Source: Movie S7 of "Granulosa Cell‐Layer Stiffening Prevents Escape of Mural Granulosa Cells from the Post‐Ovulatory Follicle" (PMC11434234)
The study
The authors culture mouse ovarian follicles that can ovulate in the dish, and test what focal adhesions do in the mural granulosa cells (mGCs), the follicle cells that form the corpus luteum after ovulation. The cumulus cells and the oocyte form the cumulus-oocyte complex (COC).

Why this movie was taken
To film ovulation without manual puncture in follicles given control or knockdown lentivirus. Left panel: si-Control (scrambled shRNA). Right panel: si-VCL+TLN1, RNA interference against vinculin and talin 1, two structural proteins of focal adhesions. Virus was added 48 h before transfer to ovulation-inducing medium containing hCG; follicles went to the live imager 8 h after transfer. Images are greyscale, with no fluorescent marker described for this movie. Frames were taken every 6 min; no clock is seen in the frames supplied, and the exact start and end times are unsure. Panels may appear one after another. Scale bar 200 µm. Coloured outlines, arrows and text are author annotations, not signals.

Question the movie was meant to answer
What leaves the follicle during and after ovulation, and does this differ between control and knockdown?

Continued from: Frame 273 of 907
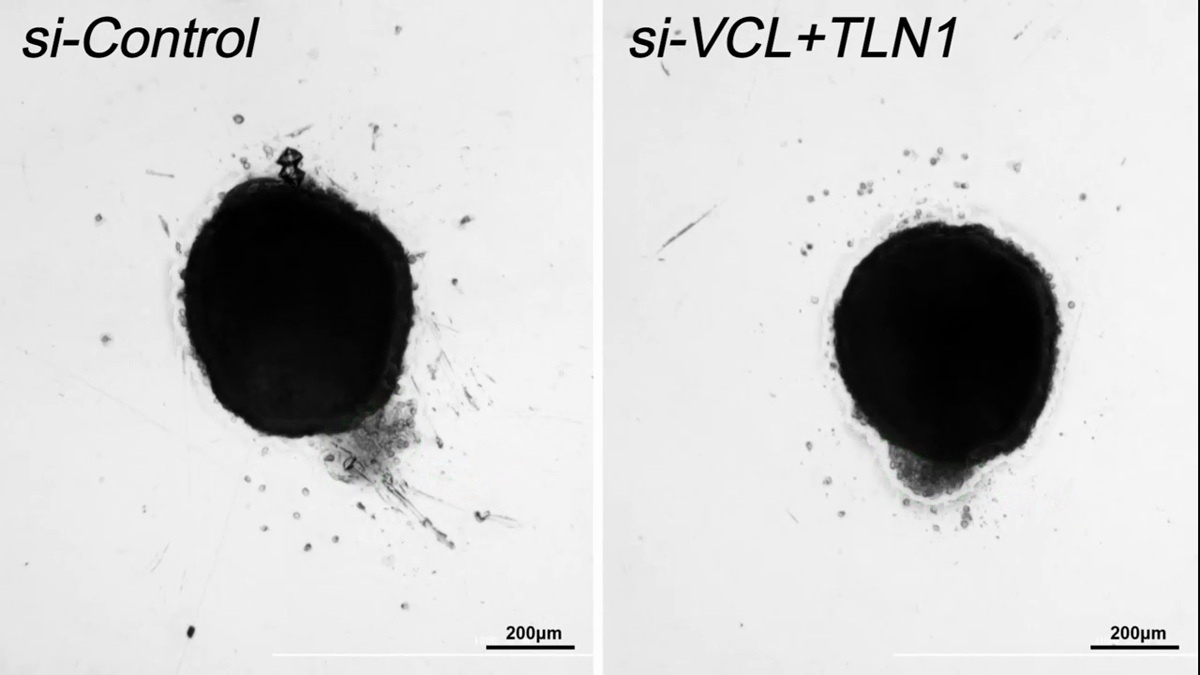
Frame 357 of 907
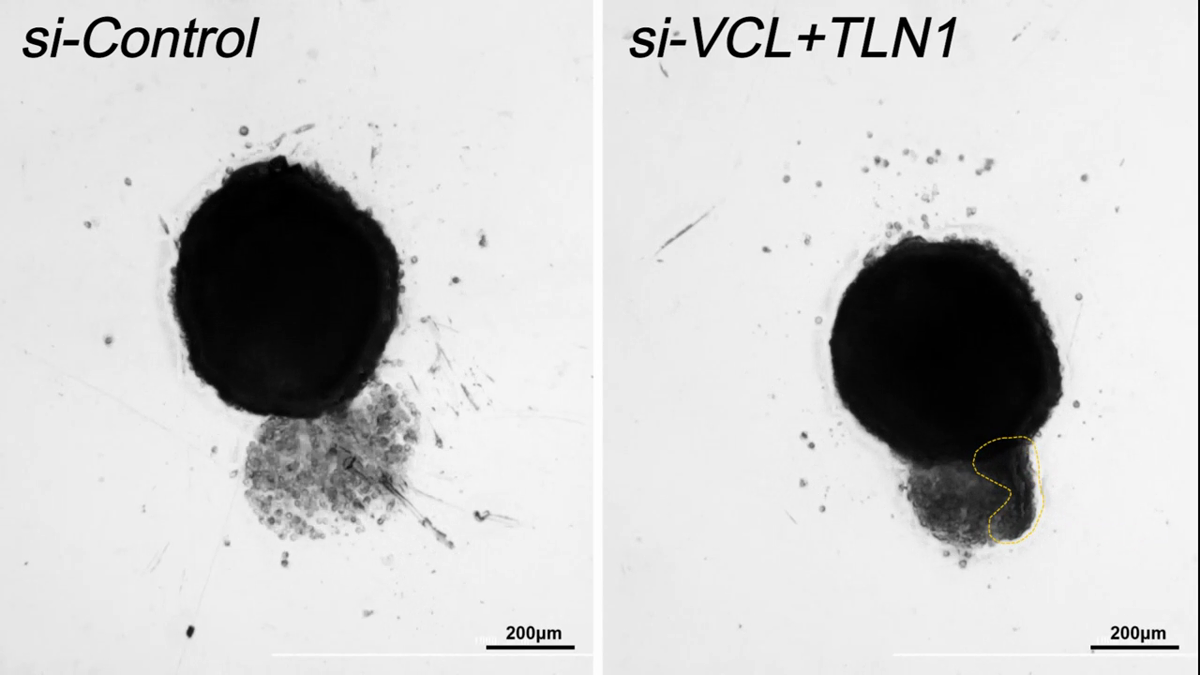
The two follicles now diverge in what they release. The control extrudes a loose COC, about 390 µm across, whose individually resolved cells fit cumulus spread by hyaluronan matrix, and no dense sheet follows it. The knockdown releases a more compact granular mass flanked by a denser, continuous band that the authors label the mGC layer. At first it is a strip roughly 70 µm wide along one side. By the end it is longer and broader, about 235 µm, still joined to the follicle at the opening.

This is the first visible sign of weakened mGC anchorage. With less talin 1 and vinculin, mGCs probably hold the basement membrane poorly yet stay attached to each other, so outflow drags them out as a sheet. Without a marker, folded cumulus or a wall flap remains possible.

Both move early, look nearly still while labels show, then jump, so rates are unreliable. The knockdown COC stays compact even further out, which weakens my emergence-stage explanation.

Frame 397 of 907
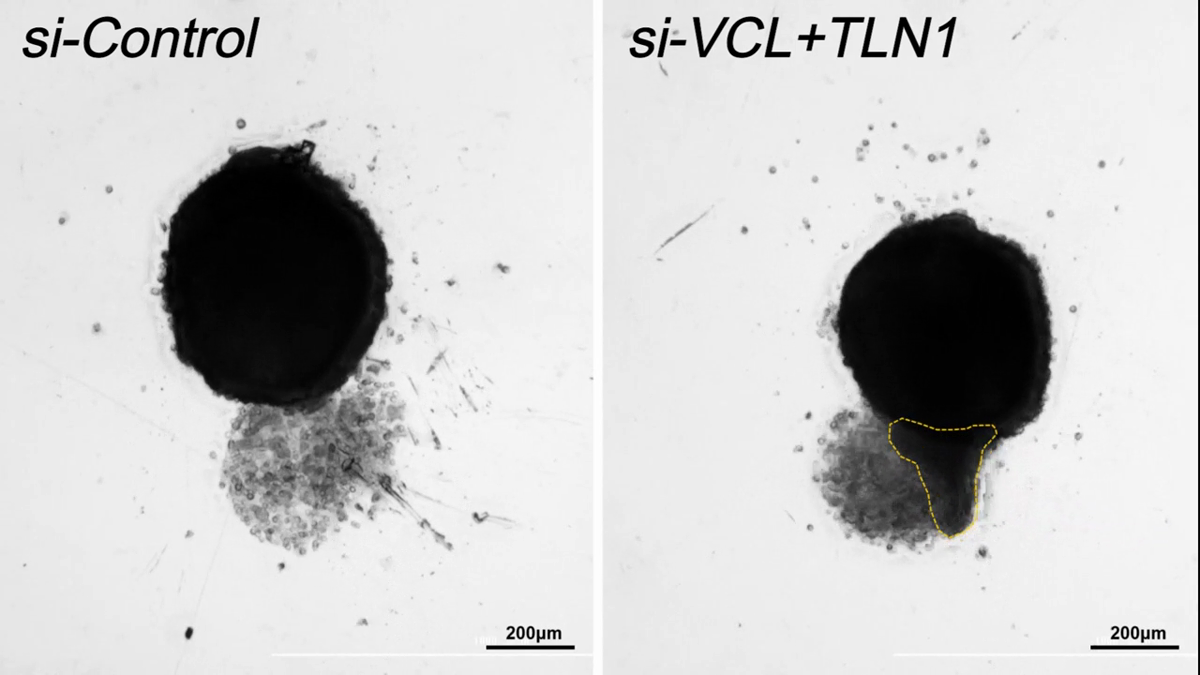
The knockdown follicle keeps losing dense tissue through its opening, while the control still releases only its COC. The tissue labelled mGC layer changes from a side band to a broad-based wedge, about 240 µm across at the opening and 260 µm long. Part of that step is the redrawn outline, and the COC swinging aside also exposes more of it. Still, its dark, continuous texture and unbroken link to the interior fit mGCs that have lost matrix anchorage but still hold one another, being drawn out as a sheet.

A tuft of pale rounded cells, about 50-60 µm across, also builds up on the knockdown wall well away from the COC, where the surface was bare at the start. These could be granulosa cells seeping through a weakened patch of wall, or theca cells loosening from outside; no gap is visible.

The knockdown follicle body narrows gradually by about 7-8%, which probably reflects emptying, though turning or wall contraction could contribute. The control body keeps its size, and no dense sheet follows its COC, which spreads slightly to about 420 µm.

The knockdown COC also loosens, with single cells now resolved at its margin. Its earlier compactness was therefore at least partly a matter of stage, contrary to my last note, and cumulus matrix expansion seems not to be blocked.

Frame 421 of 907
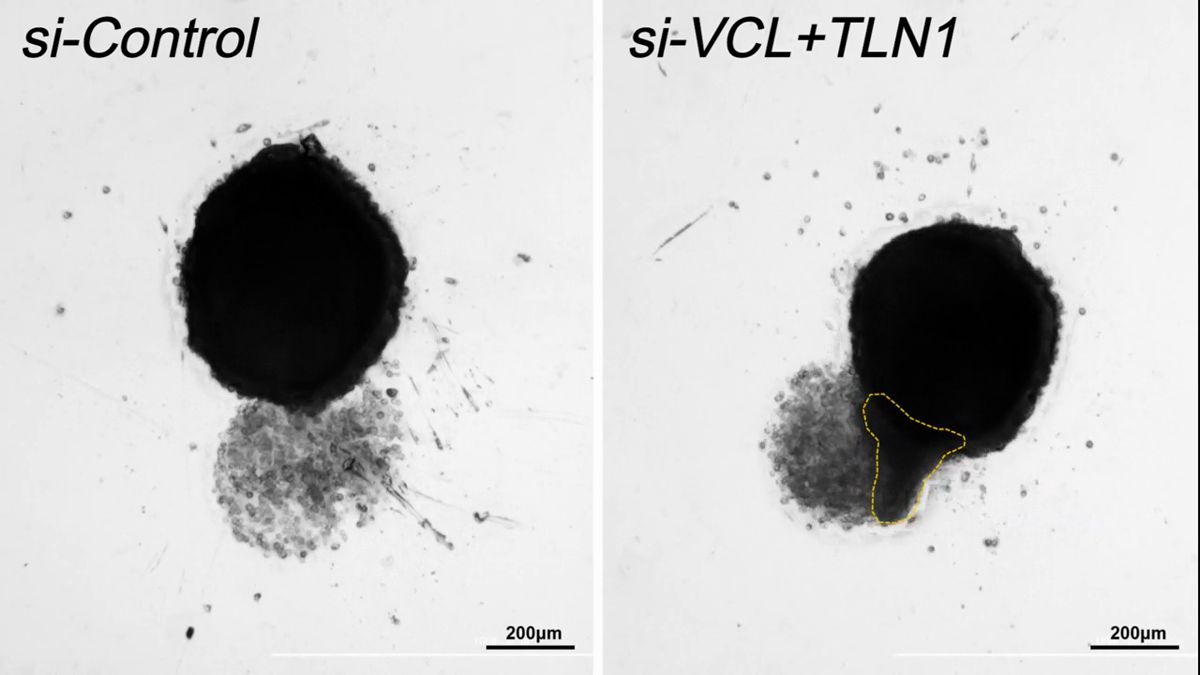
Over this interval the knockdown follicle's dense mGC sheet stays out but is not visibly drawn further. The labelled wedge keeps its size, about 240 µm across the base and 240-260 µm long, while follicle, sheet and COC together swing through roughly 20°, rocking partly back before turning further. That shared turn suggests the sheet is still physically joined to the follicle interior, as expected if mGCs keep their cell-cell junctions after losing matrix anchorage. Extrusion has probably paused because the pressure driving it has been spent. Since turning alone can change apparent width, my earlier reading of body narrowing as emptying is weaker.

The knockdown COC spans slightly more, about 370 µm against 345 µm, with more single cells at its margin; continued matrix swelling and better exposure could both contribute. The tuft of pale cells on the wall above it turns with the follicle, so it is attached there.

The control follicle slides about 40 µm, mostly in one late step, and its COC stays spread below the opening. Still no dense sheet follows, consistent with its mGCs being retained.

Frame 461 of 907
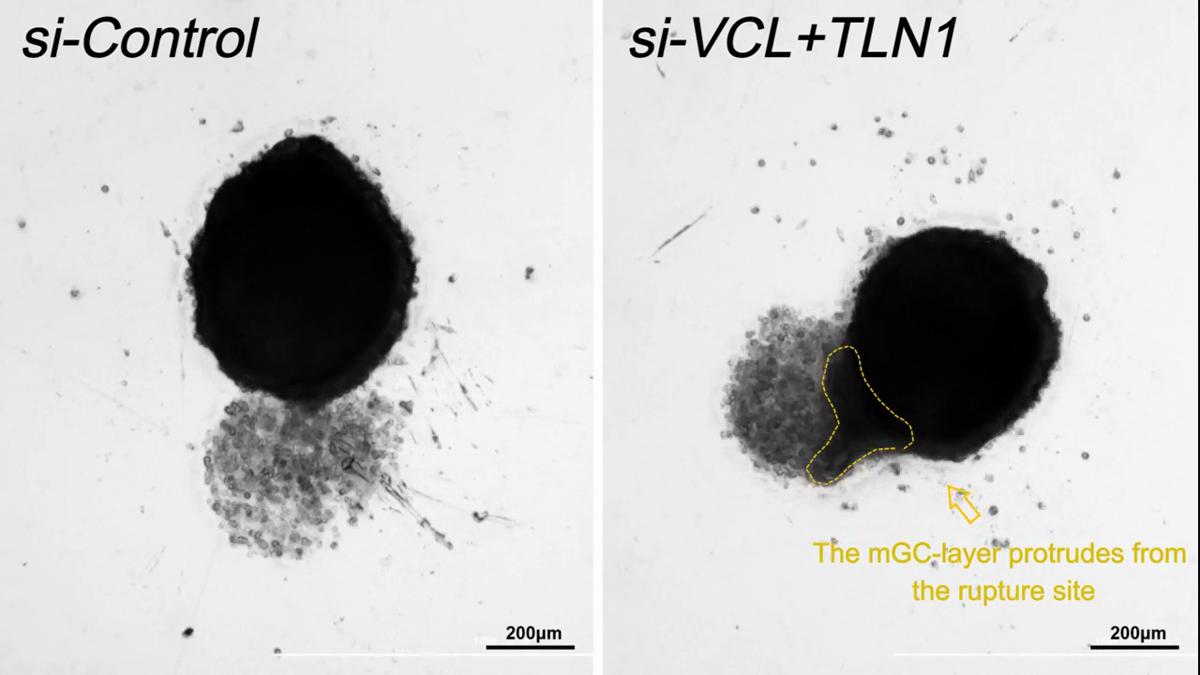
The knockdown follicle's mGC sheet stays out and joined to the interior, but little more of it emerges. Body, sheet and COC turn together by about 25° in two quick steps with a lull between. The notch on the far wall turns as much as the sheet's tip, so this is a whole-follicle roll rather than the sheet crawling. Traced length stays near 240-250 µm, which supports a pause in extrusion. The free end looks slimmer and more arm-like, probably from viewing angle, though some stretching is possible. By holding its form through both swings, the sheet still behaves as cells bound to one another, probably by cadherin junctions, after matrix anchorage has weakened.

The tuft of pale cells on the knockdown wall extends into a loose row reaching toward the COC. It may mark a stretch of wall that is beginning to leak cells, though surface cells could gather the same way.

The knockdown COC now shows more separate cells and spans about 400 µm, consistent with continuing hyaluronan-driven spreading, though the turn also exposes more of it.

The control COC loosens slightly, with clearer gaps between cells. Its follicle shifts a little without shrinking, and no dense sheet emerges, so mGC retention remains the likeliest reading.

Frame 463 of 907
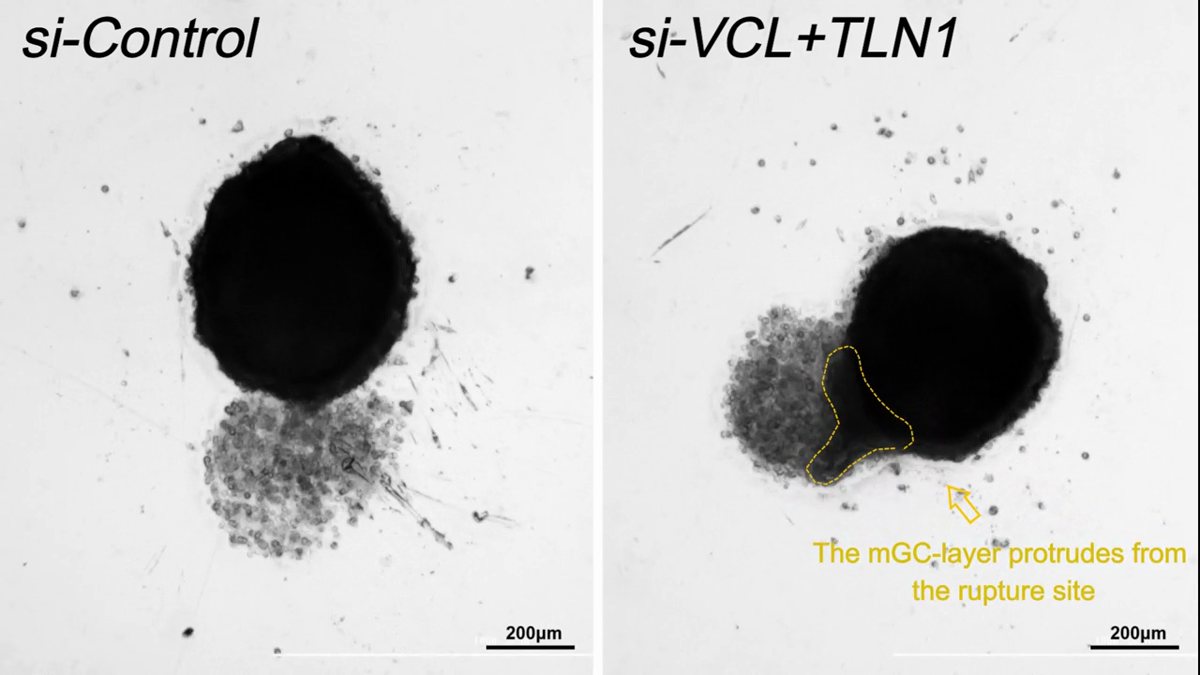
Neither follicle visibly changes over this interval. The knockdown's mGC sheet keeps its form and its join to the interior, both COCs keep the same spread, and the control still shows no dense tissue following its COC. Even the loose single cells around both follicles, which drifted or rearranged readily earlier, stay exactly in place, so this is a repeated image rather than living tissue at rest.

The stillness therefore adds nothing about whether the sheet has stopped emerging or the control mGCs remain anchored. It does not weaken the earlier inference that extrusion had paused: during the lull between the last two turns the knockdown image kept refreshing and loose cells kept moving, so that lull was real. Weakened matrix anchorage with intact mGC-mGC contacts remains the likeliest explanation for the sheet, but it is not tested further here.

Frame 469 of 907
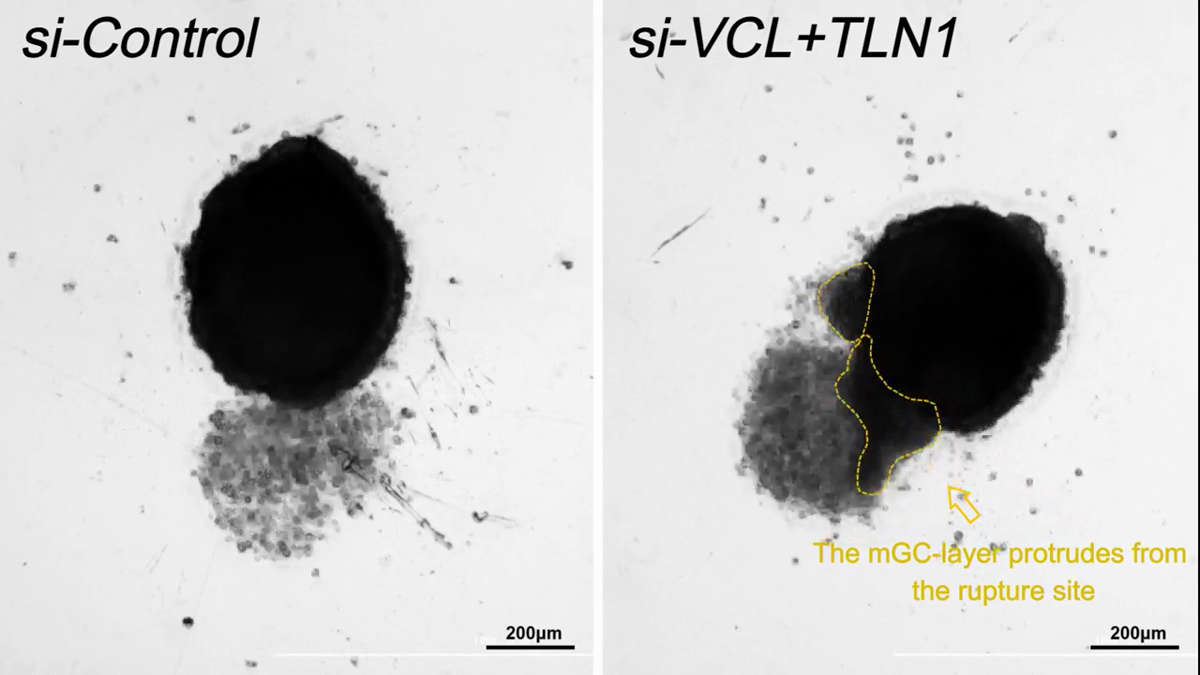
The knockdown follicle now has more dense tissue outside its wall. It first turns back by roughly 25° with sheet and COC together, then, between one fresh image and the next, a second dark patch about 120 by 180 µm appears beside the COC. The authors outline it with the mGC layer. It lies on the stretch of wall that loose pale cells had been lining, so the opening has probably widened, or a second weak spot has given way, letting out more of the layer. Out-of-plane rolling may instead have exposed tissue already outside. The first sheet also looks broader and longer, still joined to the interior. This weakens my reading that extrusion had paused, and fits poorly anchored mGCs leaving as connected pieces. The patch's granular, more translucent texture leaves trapped cumulus possible.

The knockdown COC looks denser, probably from viewing angle. The control shifts by about 15 µm, its COC stays spread, and no dense layer follows.

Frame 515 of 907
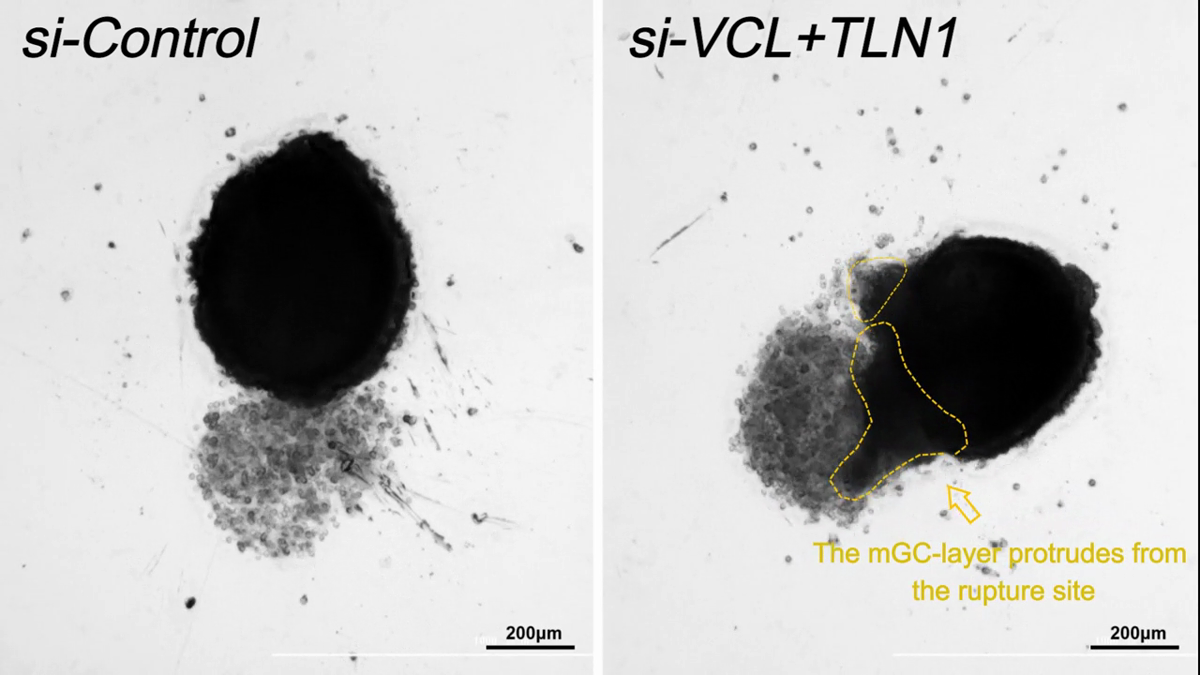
The knockdown follicle swings around its COC rather than pulling away from it, and the mGC sheet stays joined to both. After a nearly still start, the body slides about 80-100 µm and turns roughly 20°, while the COC's far edge stays put, probably stuck to the dish. The distance between the centres of body and COC stays near 450-460 µm, so the sheet is not being stretched across a widening gap. Its traced length rises from roughly 240 to 320 µm without a break. This probably reflects the turn, which shows more of the broad base, together with the redrawn outline; some fresh emergence is possible. Keeping its join through the swing fits mGCs with poor matrix anchorage still bound to each other.

The second dense patch moves with the wall rather than the COC and does not grow. That makes trapped cumulus less likely, but gives no sign of continuing outflow there.

The knockdown COC loosens again, with cells and gaps clearer, supporting viewing angle as the cause of its brief denser look. The control shifts slightly, keeps its size, and releases no dense layer.

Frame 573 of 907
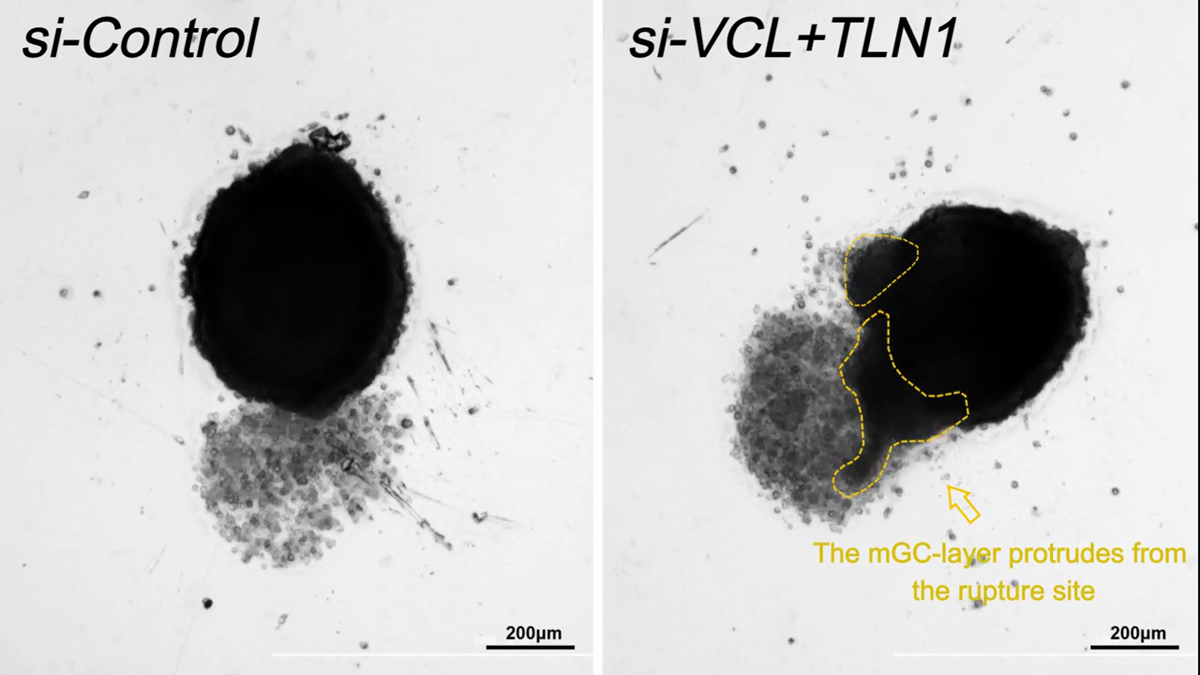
The knockdown follicle slides back by about 75 µm alongside its stationary COC, with a late step, and the free end of the mGC sheet looks like a thinner arm. The arm's tip stays against the COC while its base moves with the wall. Body and COC are no farther apart than before, within about 10 µm, so the slide shears the sheet sideways rather than pulling it out lengthwise. Much of the change is also a redrawn outline. mGCs with weak matrix anchorage may slip past one another while keeping their cell-cell contacts, but stretching is not established.

The second dense patch gradually darkens and fills out, to roughly 160 µm across. My last note saw no growth there; more mGC layer may now be emerging beside the first sheet, or rolling may be exposing it edge-on. The body keeps its size, so emptying is not evident.

The control shifts about 25 µm, and its COC stays spread with no dense sheet behind it. The pair of angular crystals that earlier floated nearby and lodged on the opposite wall comes back into view there after being hidden by the follicle; it is not released tissue, and no second rupture is present.

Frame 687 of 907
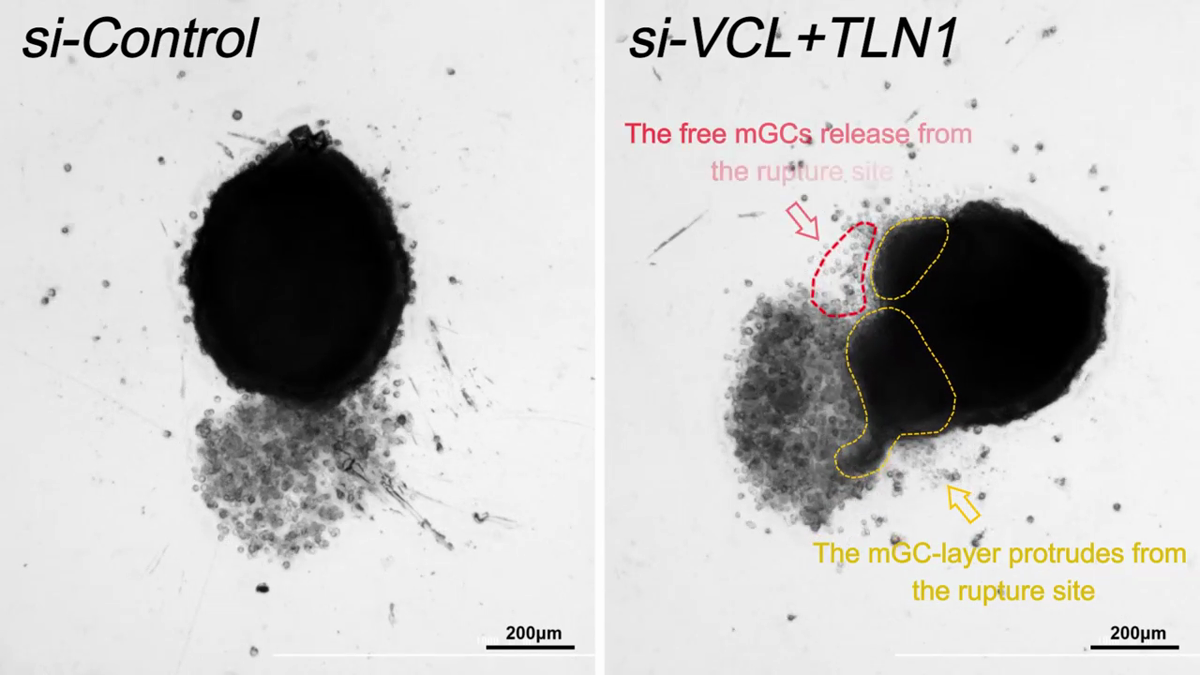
The knockdown follicle still holds its mGC sheet out through the opening, and single cells now lie between the second mGC patch and the COC. The authors label these free mGCs, suggesting that weakly anchored mGCs can leave individually as well as in sheets. Many cells already bordered that patch, however, and its edge retreats about 50-60 µm as the follicle shifts, so part of the cluster may simply be left behind. Detached cumulus cells are also possible. Small cells and fragments also collect along the other side of the opening, under the base of the first sheet, where few lay before, while open medium farther from the follicle stays clear. That favours shedding from the rupture site over a general drift of cells.

The body does move about 40 µm farther from its COC, yet the main sheet's base looks fuller and rounder, with a short knob against the COC instead of a lengthening arm. This fits some further emergence or bunching of joined cells better than stretching, although much of the apparent gain comes from the redrawn outline. The second patch darkens further, through thickening or rolling.

The knockdown COC stays put and looks denser. The control moves little, with its COC still spread and no dense sheet or comparable new cell cluster at its opening.

